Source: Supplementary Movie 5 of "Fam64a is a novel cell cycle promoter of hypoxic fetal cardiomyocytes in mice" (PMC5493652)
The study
The authors isolate cardiomyocytes from the ventricles of fetal mice, culture them under low or high oxygen, and test what controls their proliferation, including the role of the protein Fam64a.

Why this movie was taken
It is an additional example, not shown in the figures, of live imaging of Fam64a during cell division. Cultured fetal cardiomyocytes were transduced with a baculovirus carrying wild-type Fam64a tagged with GFP. Green is the GFP channel, reporting the tagged Fam64a; grey is the transmitted-light image (called phase contrast in the legend), showing cell shape. This is a single merged view, with no separate channel panels. There are 23 frames. The legend mentions an hours:minutes clock, but none is visible in the first and last frames; frame interval, scale, embryonic day and oxygen condition are not stated for this movie.

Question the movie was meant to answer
Does the Fam64a-GFP signal change as a fetal cardiomyocyte goes through cell division, and if so, when and where in the cell?

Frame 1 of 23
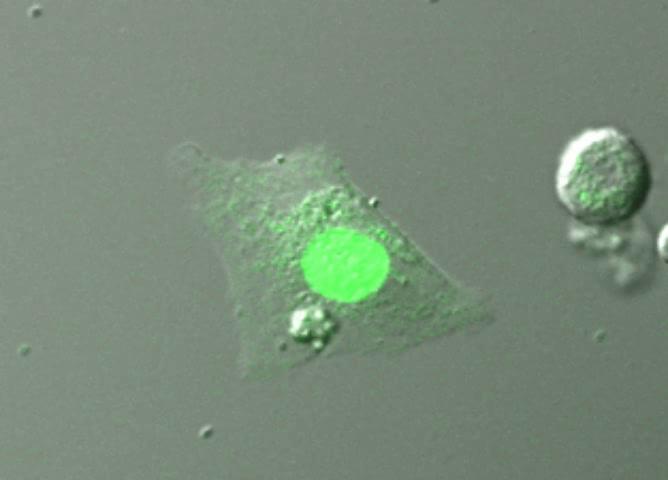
A single fetal ventricular cardiomyocyte is in interphase, holding nearly all of its Fam64a-GFP inside an intact nucleus. The signal fills a smooth-edged oval with no condensed chromosomes evident, and the cell is still flat and spread on the dish, with angular, thinly drawn-out corners rather than rounded up for mitosis. G2 is plausible given that this cell was chosen for a division movie, but the frame cannot separate G1, S and G2. The nuclear signal looks close to saturation, so modest changes in level or internal pattern could be hidden.

Organelle-rich, granular cytoplasm surrounds the nucleus and carries only faint speckled signal. The rounded neighbouring cell has similar speckles without a bright nucleus, so much of this is probably autofluorescence, perhaps mitochondrial, rather than tagged protein.

Fetal cardiomyocytes enlarge the heart by dividing, an ability mostly lost soon after birth. In other cell types, Fam64a is a nuclear protein that peaks around G2/M and is targeted by the APC/C, the ubiquitin ligase that drives anaphase and mitotic exit. Because the GFP copy comes from a viral construct, a rapid loss would point to protein destruction more than to reduced transcription, whereas nuclear envelope breakdown alone would mainly redistribute it. The movie can help distinguish these.

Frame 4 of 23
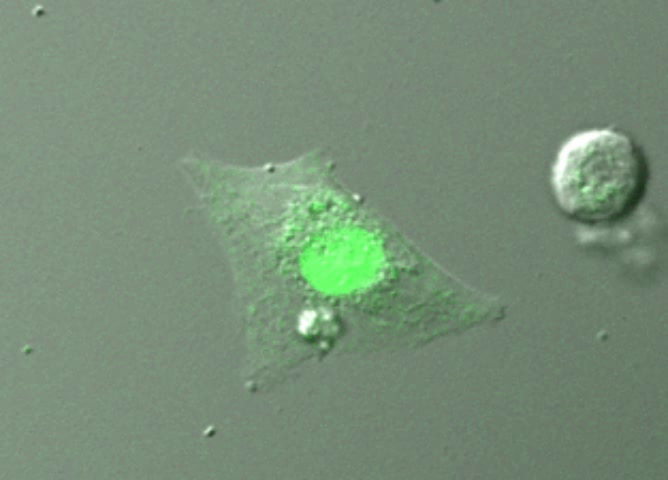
The cardiomyocyte still keeps its Fam64a-GFP in the nucleus, so neither nuclear envelope breakdown nor bulk loss of the protein has begun. What changes is the cell around it. Its free margins draw inward between the remaining attachments, leaving sharper corners, while granular organelles thicken into a collar around more of the nucleus. By frame 4 the nuclear signal has a less even upper and right border, where granules seem to overlie it, and its area is perhaps slightly smaller.

Together these changes suggest that the edges are losing some spread area under actomyosin tension as the cytoplasm gathers centrally. That would fit late G2 or early prophase, when adhesions begin to loosen before mitotic rounding, but ordinary edge motility or a small focus change could look similar. No condensed chromosomes are resolved, and near-saturated GFP could mask early condensation, so entry into mitosis is not yet shown.

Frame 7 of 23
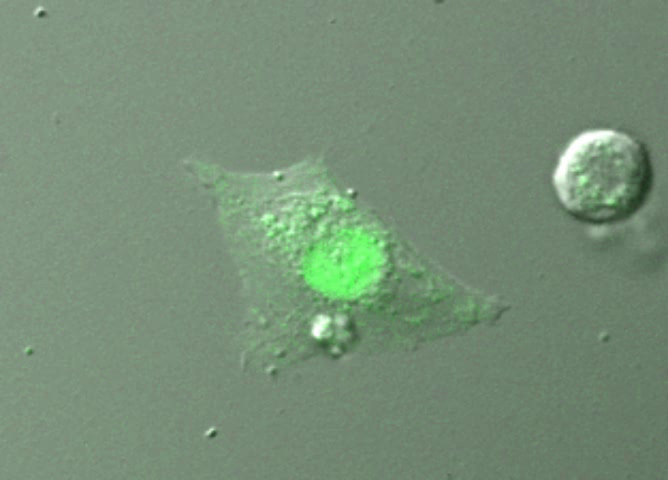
The cardiomyocyte is giving up part of its grip on the dish while still holding Fam64a-GFP in its nucleus. The lower corner pulls in stepwise toward the cell body, whereas the right tip and the two upper corners stay anchored. This uneven shortening supports the earlier idea of retraction under actomyosin tension. It would suit adhesion loss before mitotic rounding, but the cell is still flat and one retracting corner could be ordinary motility.

The nucleus covers about a tenth less area than at frame 4 and has become mottled, with darker flecks and a less crisp upper border. Less of it now sits at the display ceiling, so some of this texture may simply have been hidden before. Early chromatin condensation could also produce it, as could organelles lying over the nucleus as the cell thickens; the relief of granules across it favours at least some overlap. Organelles above the nucleus form coarser clusters that extend outward, so they are rearranging rather than simply tightening the collar. With no clear spill of Fam64a-GFP into the cytoplasm, the nuclear envelope is probably still intact. A small loss of protein cannot be excluded, but the neighbour is also slightly dimmer, so the brightness change need not come from this cell.

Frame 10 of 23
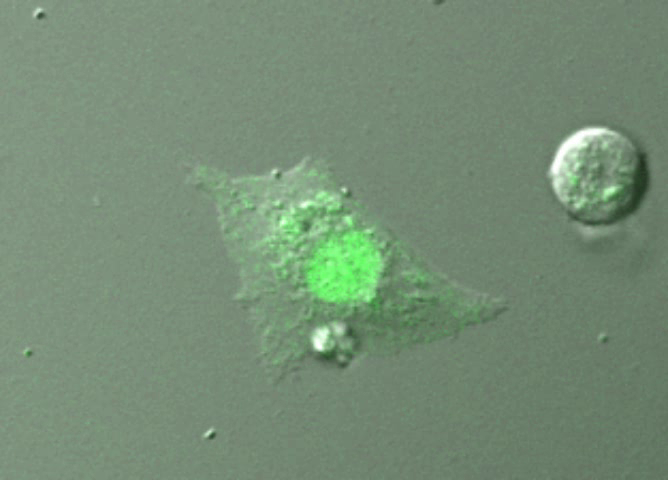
The cardiomyocyte is still in a pre-division state, with Fam64a-GFP confined to the nucleus, so the nuclear envelope is probably intact. The nuclear signal holds through frame 9 and then starts to dim at frame 10, although the nucleus keeps its area and the neighbour does not dim. The cytoplasm gains almost nothing in return, so this hints at a small early loss more than leakage, but a focus change as the cell thickens could look the same.

The cell's edges are being remodelled rather than steadily withdrawn: the lower-left margin pulls in and becomes notched, but the lower corner shifts sideways and reaches slightly outward, while an upper corner extends a pointed tip and then shortens it. This weakens my earlier link between corner retraction and mitotic rounding; ordinary adhesion turnover and protrusion explain it better.

The nucleus changes from oval to rounder, with a flattened lower-right border. Lower stretching tension from the cytoskeleton could produce this, as could rotation, while its steady area argues against swelling. Mottling now spreads across the nucleus as its signal falls below the display ceiling, so unmasked texture, overlying organelles or focus remain as likely as condensing chromatin. The organelles above the nucleus keep regrouping into a looser cluster, and no chromosomes are resolved.

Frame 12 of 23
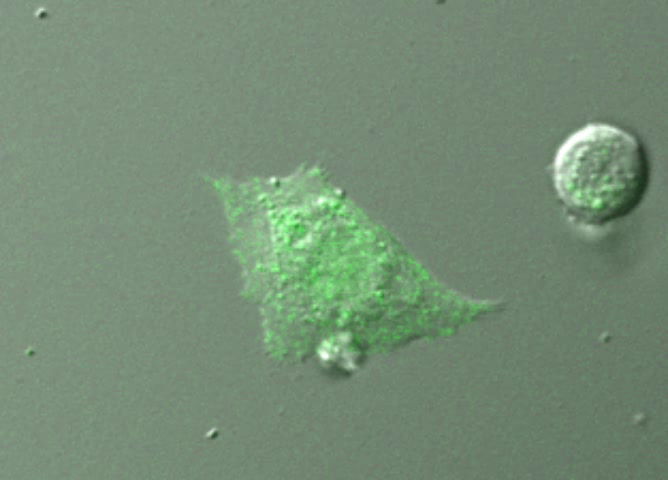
The cardiomyocyte has entered mitosis: its nuclear envelope has almost certainly broken down, letting Fam64a-GFP mix into the cytoplasm. At frame 11 the protein is still nuclear, but it has dimmed by roughly 15% since frame 10, far more than the neighbour. By frame 12 the nuclear border is gone and signal in the cytoplasm has risen by more than half, out to the cell's tips. The neighbour brightens only slightly, so this is not a general exposure change. The step takes no more than one frame interval, as expected when CDK1 activity dismantles pores and lamina.

The signal summed over the whole cell at frame 12 is about the same as at frames 10 and 11, when the nucleus was no longer heavily saturated. This makes dispersal at envelope breakdown a redistribution, with little or no destruction at this step. A weak central haze remains, perhaps from an organelle-poor spindle region or greater thickness; no chromosomes are resolved, so binding to them cannot be judged.

The lower-left corner and left edge also pull in while the right tip stays anchored, so rounding has probably begun. Frame 10 was therefore probably late G2 or prophase, making early condensation a more credible contributor to its mottling.

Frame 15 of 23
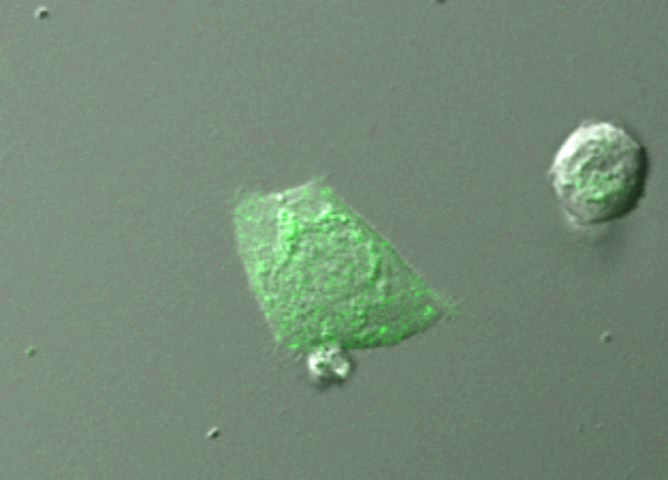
The cardiomyocyte is probably in prometaphase or metaphase, shrinking its footprint while Fam64a-GFP stays spread through the cell. The right tip, anchored until now, pulls in along with the upper-left corner, mostly by frame 14. Fine threads, probably retraction fibres, remain at the corners. This supports mitotic rounding, in which adhesions are dismantled while cortical actomyosin tightens, but rounding is incomplete and the cell keeps a flat, angular outline.

The weak central haze fades by frame 13, so it was probably leftover nuclear protein still mixing, or a focus effect, rather than lasting spindle enrichment. No chromosome-shaped signal replaces it, giving no sign of strong chromatin binding. By frame 15, coarse granules line the sides of a finer-textured central zone, perhaps because the spindle excludes larger organelles.

Diffuse signal remains well above the neighbour's, with no clear bulk loss. With no separating chromosomes or furrow, anaphase is not shown; APC/C-driven destruction, if it occurs, probably still lies ahead.

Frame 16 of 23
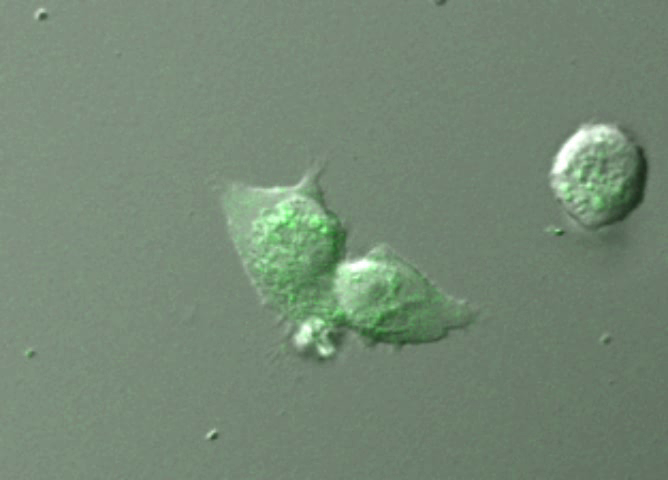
The cardiomyocyte has gone through anaphase and most of cytokinesis within one frame interval, and its diffuse Fam64a-GFP has dropped sharply. Two domed daughters now meet at a deep cleft, which cuts in furthest from the upper right and leaves contact near the lower edge. The actomyosin ring has therefore closed most of the way, but abscission cannot be judged. Both daughters already push their outer ends outward, at the right tip and upper-left corner, so adhesion is being rebuilt as CDK1 activity presumably falls.

The summed signal of the pair is about 40% below the mother's at frame 15, with a fainter diffuse haze still spread through both daughters and across the bridge between them, on top of speckles like the neighbour's probable autofluorescence. So most, but not all, of the tagged protein has gone by the time the furrow is deep. Splitting one cell in two does not dilute a protein, thicker cell bodies should look brighter, and no nucleus regains the signal. This favours destruction, probably by the APC/C, over redistribution, and the neighbour's steady speckles argue against a general exposure change. Whether loss began before or after chromosome separation falls between frames. The left daughter keeps more speckle, perhaps because it inherited more organelles.

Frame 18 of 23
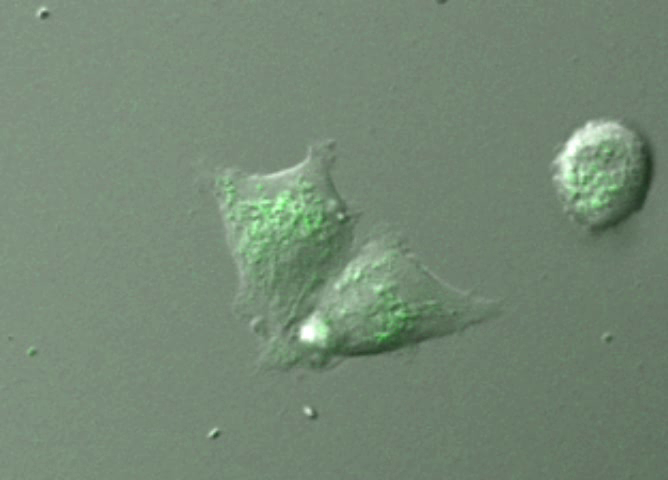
The two daughters are flattening back onto the dish as they leave mitosis, and they still show no Fam64a-GFP returning to a nucleus. By frame 17 both cell bodies are lower and broader. By frame 18 the left daughter has spread a thin sheet at its lower end, crossed by fine lengthwise ridges that may be cytoskeletal bundles. This fits adhesions rebuilding after CDK1 activity falls. The cleft has opened further, but the lower ends still meet around a compact refractile lump. That lump rode on the mother beside her nucleus from the first frame, so it is probably attached debris rather than blebs or a product of division, and it hides whether abscission has occurred.

The summed signal of the pair falls by about another fifth by frame 17, as the last diffuse haze fades, and then levels off, so loss continued after furrowing. Speckles gather mainly away from the cleft, beside smoother areas that may be re-formed nuclei. Those areas stay dark although nuclear import should be resuming, which strengthens destruction over redistribution. The speckles resemble the neighbour's, supporting autofluorescent organelles.

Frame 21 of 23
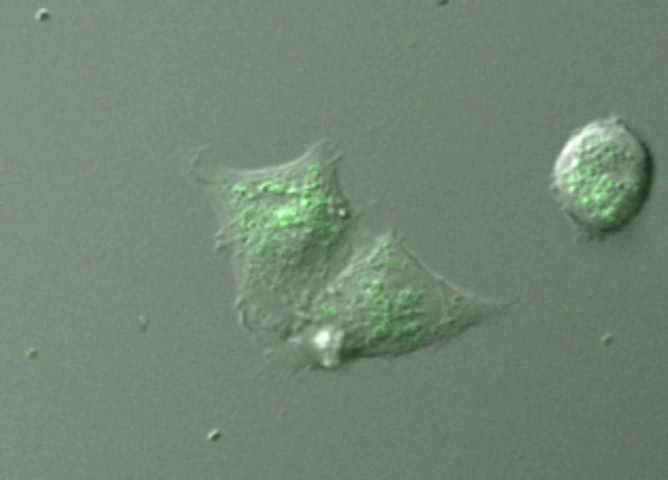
The daughters have left mitosis, probably for early G1, and still keep their nuclei free of visible Fam64a-GFP, so the drop at mitotic exit is more than a brief dip. Their summed signal stays level at what is probably organelle autofluorescence. The viral construct may still be producing the protein. In other cells, APC/C with its partner Cdh1 is active from late mitosis into G1 (PMC2635356) and could keep destroying it, but slow resynthesis or GFP maturation would look the same this soon. The left daughter's brighter central patch at frame 21 is small, irregular and granular, so it is more likely clustered organelles than a refilling nucleus.

Both cells redistribute their organelles as the interphase cytoskeleton presumably reassembles: speckles reach the left daughter's upper corners and the right daughter's tip, and the right cluster loosens. Their edges probe rather than spread steadily. The lower sheet ruffles at frame 19, then thins and curls, while the upper-left corner extends a thin fan by frame 21. The refractile lump persists where the lower ends meet, leaving abscission unresolved.

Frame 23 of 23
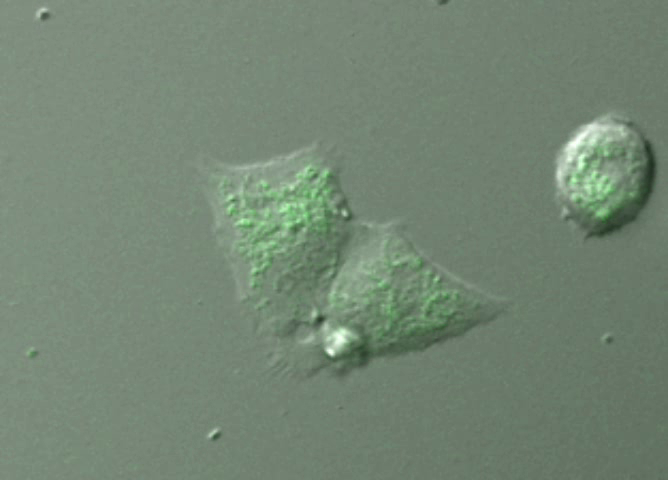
The daughters are settling, probably into G1, without visibly rebuilding a nuclear pool of Fam64a-GFP, even as they flatten and press together. The left daughter's bright patch is still part of a dense speckle cluster at frame 22 and loosens into separate granules by frame 23, with others strung down its outer side; this supports clustered organelles rather than a refilling nucleus. The right daughter's speckles now sit mostly around smoother regions, one probably the nucleus, and these stay dark.

The cleft is closing from its upper end: the right daughter's pointed apex broadens into a thin sheet that reaches the left daughter's flank by frame 23. This is probably actin-driven spreading, but touching edges do not show that junctions have formed. A small knob beside the persistent lump could be a midbody remnant or debris, so abscission remains unproven.

Overall, the movie shows nuclear Fam64a in interphase, some nuclear dimming just before mitosis, dispersal at mitotic entry with little change in total, and loss around anaphase and cytokinesis that lasts to the end. Destruction fits best, but testing APC/C's role would require blocking it or the proteasome.

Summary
Over 23 frames (interval not stated; the paper's other cardiomyocyte movie runs at about 12.5 minutes per frame), one fetal cardiomyocyte divides into two daughters, and its Fam64a-GFP changes place and then level. In frames 1–10 the cell is flat and keeps the protein in its nucleus while its edges and organelles rearrange. The nuclear signal slips off saturation over these frames and dims clearly at frames 10–11, with little gain in the cytoplasm; a small early loss or a focus change could explain this. By frame 12 the envelope has almost certainly broken down, and Fam64a-GFP spreads through the cytoplasm with its total about unchanged. During frames 12–15 the cell pulls in its corners, as adhesions loosen and the cortex tightens, while the diffuse signal stays high. Between frames 15 and 16 it passes through anaphase and most of cytokinesis, and whole-cell signal falls by about 40%; after a further fall by frame 17 it stays level, at what is probably autofluorescence. If that level is the baseline, about three quarters of the tagged protein went in one interval. In frames 17–23 the daughters flatten, respread and touch again, with no visible nuclear refilling. Destruction explains this better than redistribution, and APC/C is known to target Fam64a for degradation in each cell cycle (PMC9118685). The refractile lump was already present at frame 1, so it is probably attached debris rather than a product of division. Abscission remains unproven.

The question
Yes, the signal changes, and this movie answers when and where clearly at the resolution of single frames, for one cell. Fam64a-GFP is nuclear before mitosis (frames 1–11), spreads through the cytoplasm at mitotic entry (between frames 11 and 12), remains diffuse through probable prometaphase or metaphase (to frame 15), is mostly lost by late cytokinesis (frame 16), and has faded to a steady level by frame 17. The daughter nuclei stay dark to frame 23. The paper's other cardiomyocyte follows the same course: nuclear, then faint and diffuse, with a trace left in the dividing pair and nothing one or two frames later. Its fibroblast differs, keeping clear signal in both daughters after cleavage, including in their re-forming nuclei, before losing it. The authors describe the cardiomyocyte loss as coming before anaphase. This movie fits an earlier loss than in the fibroblast, but it cannot place the main drop before or after chromosome separation, and some haze outlasts the furrow. Saturation prevents measuring total protein in the early frames, and neither degradation nor Fam64a's function is tested. Remaining speckles resemble the neighbour's probable autofluorescence.

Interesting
First, the mother never rounds fully, and her daughters respread toward her former corners (frames 7, 15, 18 and 23). Fine threads left at frame 15 may preserve adhesion sites that guide respreading; in other cells, retraction fibres do carry this memory of the mother's footprint (PMC7614879). I am fairly confident of the pattern but not of the cause here. Cutting the fibres by laser, or imaging integrins and actin, would test it.

Second, organelle speckles surround a finer-textured centre at frame 15, then lie mostly away from the cleft at frame 18, with more in the left daughter. The spindle may exclude mitochondria and partition them unevenly. Confidence is low to moderate, because identity and cell thickness are uncertain. A mitochondrial dye with volumetric imaging, plus untransduced controls, would test this.

Third, no chromosome-shaped Fam64a-GFP appears in frames 12–15, suggesting that the protein does not strongly bind mitotic chromatin despite its nuclear interphase home. Confidence is moderate, since weak binding or poor focus could hide it. Confocal imaging with a histone marker, and endogenous tagging to avoid overexpression, would test it.

